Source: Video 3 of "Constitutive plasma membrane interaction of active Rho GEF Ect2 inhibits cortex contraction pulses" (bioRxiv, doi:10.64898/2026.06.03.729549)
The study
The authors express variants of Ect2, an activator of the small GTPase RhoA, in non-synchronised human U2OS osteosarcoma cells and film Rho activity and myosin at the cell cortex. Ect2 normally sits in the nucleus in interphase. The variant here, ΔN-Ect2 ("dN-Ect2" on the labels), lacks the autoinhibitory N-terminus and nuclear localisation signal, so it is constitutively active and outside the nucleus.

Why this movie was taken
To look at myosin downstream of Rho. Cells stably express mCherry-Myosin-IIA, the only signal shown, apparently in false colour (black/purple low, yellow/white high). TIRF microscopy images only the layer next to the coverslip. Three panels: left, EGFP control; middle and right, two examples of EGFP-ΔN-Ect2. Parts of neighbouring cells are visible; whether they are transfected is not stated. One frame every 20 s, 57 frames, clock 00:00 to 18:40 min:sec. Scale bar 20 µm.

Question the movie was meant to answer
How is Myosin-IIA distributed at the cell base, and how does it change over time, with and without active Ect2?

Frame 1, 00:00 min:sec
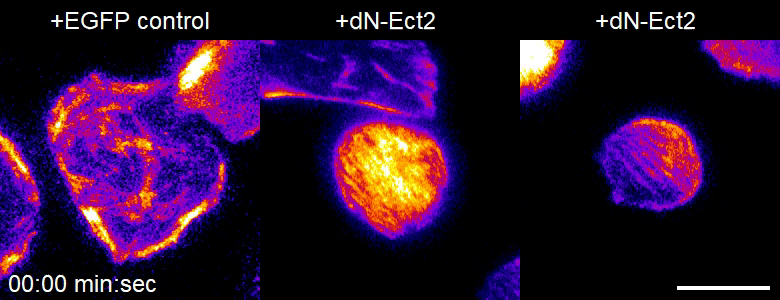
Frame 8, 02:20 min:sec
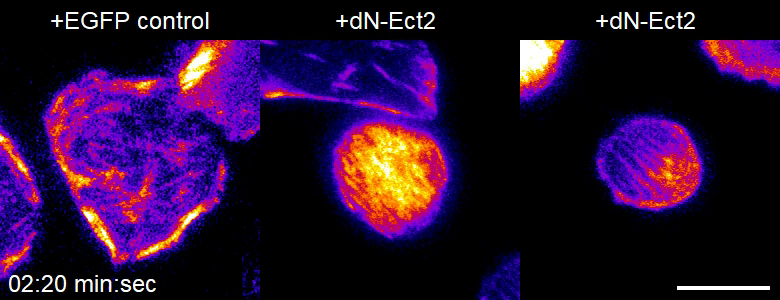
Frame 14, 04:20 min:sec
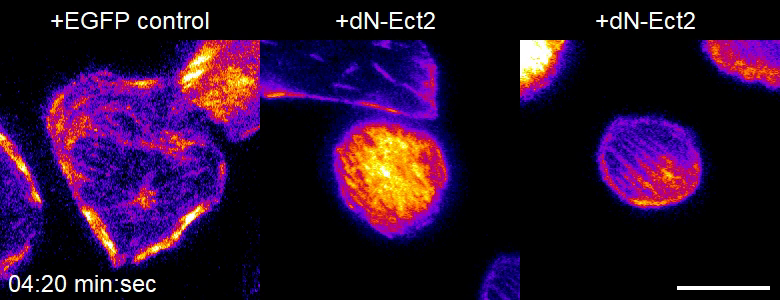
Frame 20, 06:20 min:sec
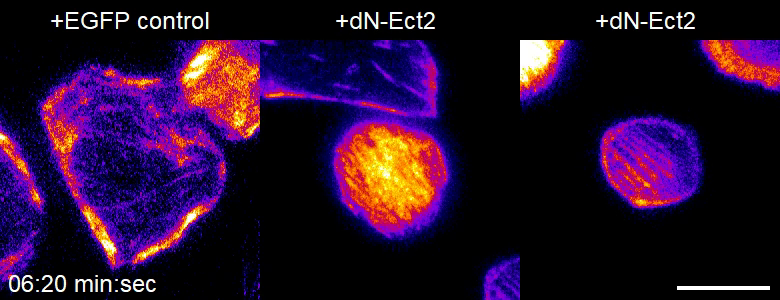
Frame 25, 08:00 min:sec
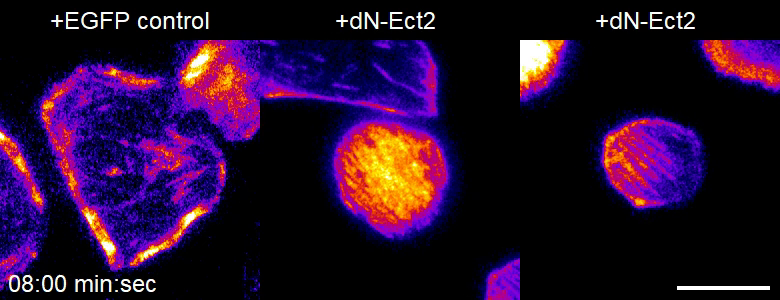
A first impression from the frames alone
A contractile zone circulates in one sense for about one and a half laps over a stationary fibre array. Seen: Myosin-IIA enrichment passes from the right flank to the lower side, left margin, top and back to the right by about 13:40, then repeats the route to the left side by 18:40, while fibres keep their orientation. Similar states recur after about 12-13 min. Inference: a constitutively active GEF does not impose constant or uniform contraction, so feedback downstream or in its recruitment must set place and timing. Delayed local inhibition of Rho is one possibility; Rho is not imaged. One-way persistence also raises the question of what fixes the direction of rotation.

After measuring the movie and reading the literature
Contraction zone circles a cell over fixed fibres
In one cell with permanently active Ect2, a patch of the motor protein myosin travels steadily around the cell's edge about one and a half times while the central fibres stay put; the authors report the circling themselves, and what drives it or sets its direction is untested.

What is not tested comes first: nothing was inhibited, no wave was filmed starting, and fibre rotation was checked in one cell. Cause and choice of direction are therefore inference.

The myosin zone really circulates in the cell described. Its rim signal advances clockwise by 533 degrees in 18.7 minutes, nearly one and a half laps, with 56 of 56 steps in the same direction. The pattern is inverted after 7 minutes (correlation -0.86) and returns after 13 (0.89). The other active-Ect2 cell and the EGFP cell show no consistent direction (indices 0.17 and -0.06 against -0.80), although the EGFP signal wanders by a net 380 degrees, so net turning alone is not a safe score.

The first reader's refuting test was whether the cell turns with the zone. It does not. The central fibres match their starting orientation best at zero rotation in 57 of 57 frames, and the search recovers artificial turns of 15 and 60 degrees. The outline does move, by about half a micrometre, consistent with the rocking the authors describe.

One cell in each of Movies 1, 4, 5 and 6 also has a circulating zone, with periods from about 9 to 20 minutes. Three of the five cells run clockwise and two counter-clockwise, but one of those two is a 3D rendering that may be mirrored. In TIRF alone it is three to one, too few to say that direction is random. The second cell of Movie 1 shows no clear lap. In Movie 6, Ect2 is lowest where Rho is highest (r = -0.88), and myosin follows Rho by about a minute.

The best reading is a travelling Rho wave confined to the adherent rim, with delayed inhibition behind it. A mechanical loop, in which rocking helps trigger the next sector, is not excluded: my attempt to order edge motion and myosin changed with the definition of the edge. That feedback sets place and timing is reasonable, but only partly supported.

The source paper already reports this. Fig. 3A shows this very cell with arrows around the rim, Fig. 3B plots two peaks about 13 minutes apart, and the text, Fig. 3H and Fig. S3 describe the rocking, myosin after Rho, and near anti-phase Ect2 and Rho. It leaves the mechanism open. I did not find there the fixed-fibre control, the lap count or handedness. Ect2-driven Rho waves, including spirals, are known in frog oocytes, Ect2-dependent actomyosin waves in fly nurse cells, and GEF-H1-driven Rho waves in U2OS. The observation is sound but already in its source.

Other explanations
1. Whole cell or cytoskeleton rotates: excluded for this one cell by zero rotation of the central fibres, with a working positive control. Below 0.02. Not tested in the other cells.
2. Display, bleaching, saturation or stage artefact: the other two featured cells lack the pattern, no mapped pixel saturates, it recurs after 13 min, and it occurs in other recordings including spinning disk. Below 0.02.
3. TIRF depth or tilting only: cells do rock, so tilt may modulate intensity. But Ect2 falls where Rho and myosin rise (1 cell measured), which one shared distance change would not give, and basal myosin moves in spinning disk. As sole cause about 0.05; as a contribution likely.
4. Mechanical feedback loop, in which contraction tilts the body and tension or adhesion change triggers Rho further on: not excluded. The edge bulge circulates, but its lag to myosin depends on edge definition. About 0.25, overlapping the best explanation.
5. Built-in chirality sets direction: not excluded. Counts are 3 clockwise to 2 counter-clockwise, or 3 to 1 in TIRF alone, too few to tell a bias from chance. About 0.15.

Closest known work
Nearest: the source preprint (opened), which reports the behaviour and shows this cell. Left as new: a numerical lap count and a fixed-fibre control in one cell, plus unproven mixed handedness.
PMC9206115 (passages opened): Ect2 lacking its NLS plus the RhoGAP RGA-3/4 gives Rho waves with well-developed spirals in frog oocytes; Ect2 alone drives waves in starfish. Same: Ect2-driven Rho waves, with F-actin/RGA-3/4 as delayed negative feedback. Differs: large egg cortex and many waves, not one zone on an adherent rim.
PMC10659369 (passages opened): Ect2/Pebble needed for actomyosin waves in fly nurse cells, with nuclear release of Ect2 and RhoGAP15B. Differs: no single circulating zone in the passages read.
PMC7710677 (passages opened): U2OS Rho/GEF-H1/myosin pulses and recurring propagating waves. Differs: GEF-H1-driven; no circling rim zone in the passages read.
PMC11378911 (passages opened): endothelial edge Rho waves with myosin as slow inhibitor. Differs: random edge waves, no laps, no Ect2.
PMC5636809 (abstract only): oocyte surface contraction wave guided by a cdk1 gradient.
PMC7380942 (abstract only): periodic RhoA/Rac1 waves in migrating cells.

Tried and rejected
Edge motion leading the myosin zone: radius leads by 5-7 frames at fixed thresholds but 14 at half-maximum, and the strongest negative edge-velocity lag changes sign (-2 to -4 against +4); rejected as an ordering test. Movie 6 edge analysis spoilt by labels and drifting area, with weak correlations; not used. Movie 1 lower cell as a counter-rotator: not convincing by eye, and a first ring placement gave 42% negative steps. First EGFP segmentation lost its mask and was replaced by a fixed disc, where the net phase still wandered +380 deg. Net phase of the middle cell is meaningless at its amplitude of 0.009. A fixed 12-13 min period as a general property: rejected, as other cells give about 9 to 20 min.

